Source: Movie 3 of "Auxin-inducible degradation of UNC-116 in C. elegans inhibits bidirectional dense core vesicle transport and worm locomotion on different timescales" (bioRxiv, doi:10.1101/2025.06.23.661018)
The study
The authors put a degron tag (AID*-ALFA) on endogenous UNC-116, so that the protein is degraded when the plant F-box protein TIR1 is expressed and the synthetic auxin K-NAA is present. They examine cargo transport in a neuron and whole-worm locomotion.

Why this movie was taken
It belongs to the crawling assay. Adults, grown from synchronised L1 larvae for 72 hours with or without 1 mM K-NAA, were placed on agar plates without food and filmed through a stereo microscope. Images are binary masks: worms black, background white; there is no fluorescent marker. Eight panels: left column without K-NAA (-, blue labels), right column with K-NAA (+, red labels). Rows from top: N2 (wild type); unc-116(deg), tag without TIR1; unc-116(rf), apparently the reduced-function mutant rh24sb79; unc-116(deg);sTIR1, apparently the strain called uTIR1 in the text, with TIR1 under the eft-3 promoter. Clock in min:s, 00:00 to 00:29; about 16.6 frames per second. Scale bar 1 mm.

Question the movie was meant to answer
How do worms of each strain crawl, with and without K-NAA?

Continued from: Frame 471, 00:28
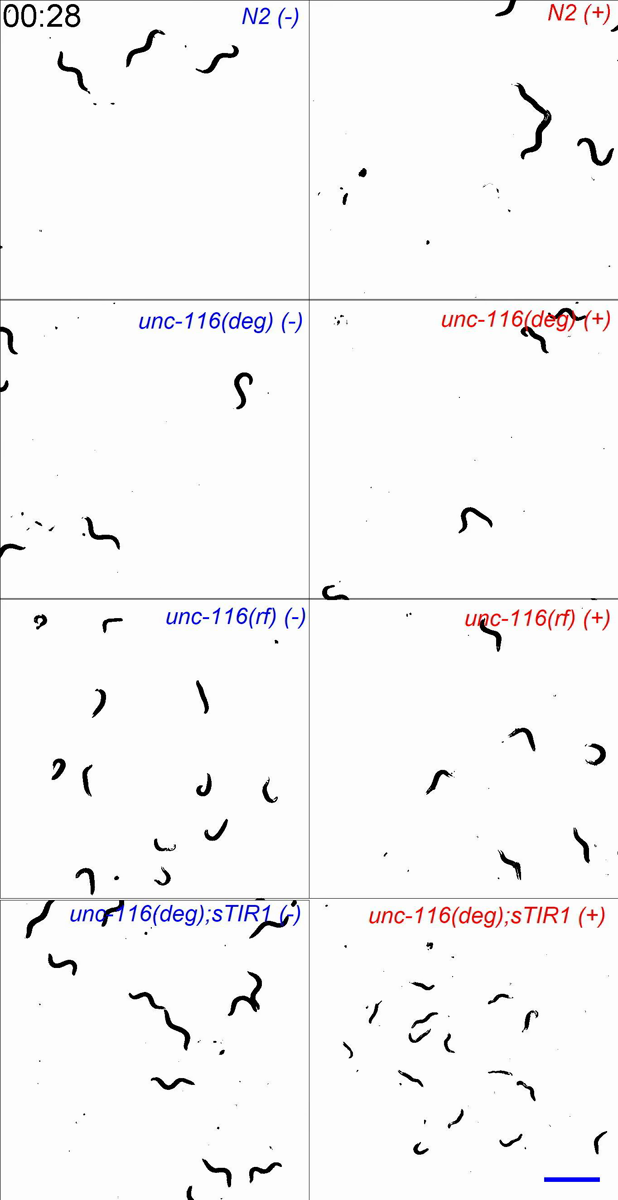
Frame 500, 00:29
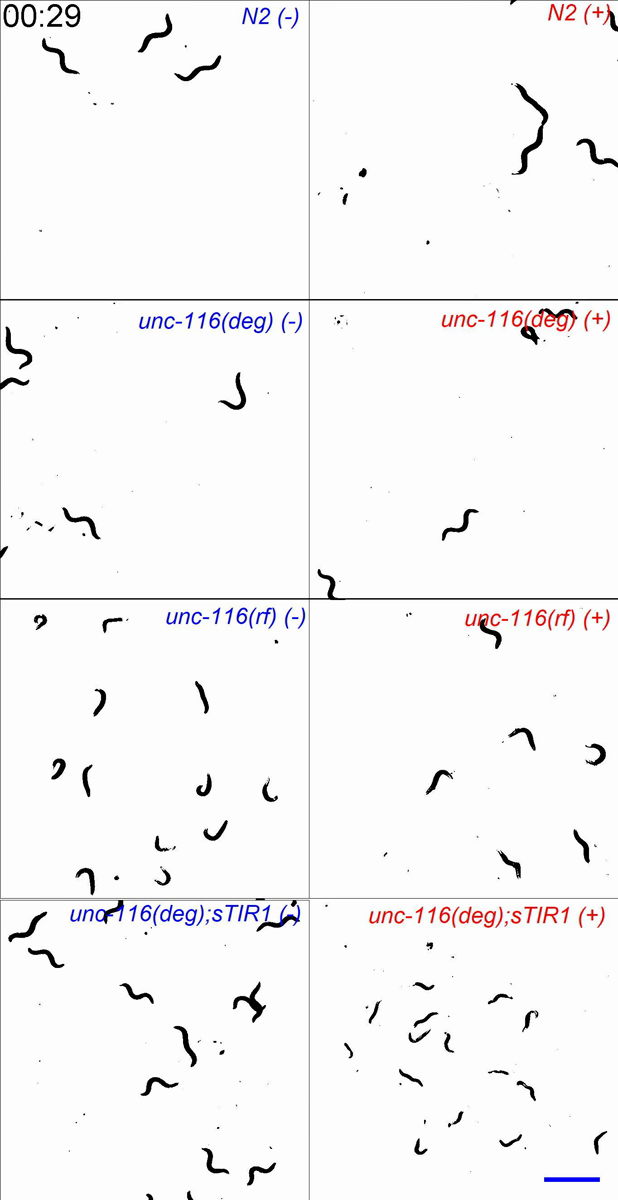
Untreated unc-116(deg);sTIR1 worms end the recording still crawling. The two siblings that had nearly met end to end move apart, and one below them leads its tip down from a shallow wave into a deeper arch. An unc-116(deg) worm without K-NAA sheds its arch at one end while the other end makes a new hook. On K-NAA, one unc-116(deg) worm closes into a loop and another turns an arch into an S as it advances. Untreated N2 worms travel roughly 0.3–0.4 mm.

The unc-116(rf) worms stay in place. Two small K-NAA-treated unc-116(deg);sTIR1 worms change posture, one opening a hook and one bending into an S, without clear travel. Their muscles can therefore still contract, and weak coordination or drive is likelier than complete paralysis. UNC-116 loss therefore probably disables crawling, but the movie does not show in which tissue, or how much stunted growth contributes.

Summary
Worms crawl by alternating contraction of dorsal and ventral muscle, driven by motor neurons, and passing each bend along the body against the agar. From 00:00 to 00:29, N2 and unc-116(deg) worms with or without K-NAA, and untreated unc-116(deg);sTIR1 worms, crawled, reversed and turned. Forward cycles lasted about 2.1 s in N2, 2.0 s in unc-116(deg) and 2.6 s in untreated unc-116(deg);sTIR1; an N2 cycle carried the body roughly 0.4 mm. N2 and unc-116(deg) worms without K-NAA also ran the sequence of reversal and omega turn: an N2 worm backed up from 00:02 to 00:04 and turned by 00:08, and an unc-116(deg) worm did so twice, at about 00:04–00:08 and 00:08–00:14. In each, the head curled in, slid past the tail and led out.

The unc-116(rf) worms in both conditions, and the K-NAA-treated unc-116(deg);sTIR1 worms (about 0.5 mm, half the N2 length), drifted no more than about 0.16 mm in 30 s. Many still bent slowly. One untreated unc-116(rf) worm went from nearly straight to hooked between about 00:04 and 00:11, and another became V-shaped after 00:24. One treated unc-116(deg);sTIR1 worm went from C to S between about 00:12 and 00:17. Muscle therefore still contracts, but without a travelling wave or visible propulsion.

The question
The movie answers clearly at the level of behaviour. Median net speeds were about 0.17 and 0.13 mm/s in N2 without and with K-NAA, 0.19 and 0.11 in unc-116(deg), and 0.14 in untreated unc-116(deg);sTIR1, against 0.005 or less in unc-116(rf) and treated unc-116(deg);sTIR1. So the tag alone does no obvious harm, and stopping needs TIR1 with K-NAA or the mutation. The lower net speeds on K-NAA come from few, often touching or turning animals. The cause is answered only partly. UNC-116 loss is likely, but protein levels are not shown, TIR1 plus K-NAA without the tag is missing, treated worms are stunted, and this movie cannot name the tissue. The paper's companion movie of worms treated only for 24 hours as they became adults helps with the last two: treated animals are nearly full size yet crawl at about 0.04 against 0.12 mm/s with somatic TIR1, and 0.03 against 0.07 with neuronal TIR1. Stunting is therefore not needed for slow crawling, and neuronal loss is enough to impair it.

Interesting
1. Slow bending without travel. About half the immobile worms change the bend of one end over seconds, some from one side to the other, so weak drive or failed relay may be at fault rather than contraction itself. I am sure of the changes, not of the cause. High-magnification curvature tracking, muscle calcium imaging and optogenetic stimulation of motor neurons or muscle would test it.

2. A mild defect without auxin. Untreated unc-116(deg);sTIR1 worms are about 15% shorter than unc-116(deg) worms and cycle more slowly. TIR1 can deplete some degron-tagged proteins without auxin (PMC7252403), so background loss of UNC-116 is plausible, though slower development would also fit. Measuring UNC-116 by its ALFA tag, and a TIR1-only strain, would decide.

3. Stunted growth and resting posture. Treated unc-116(deg);sTIR1 worms are shorter and thinner than unc-116(rf) worms and lie mostly in shallow bends, whereas many unc-116(rf) worms are hooked. Chronic degradation may remove more UNC-116 than the mutation does, or body size may set posture. The size difference is clear, its origin is not. Developmental staging, pharyngeal pumping counts and graded K-NAA doses would help.

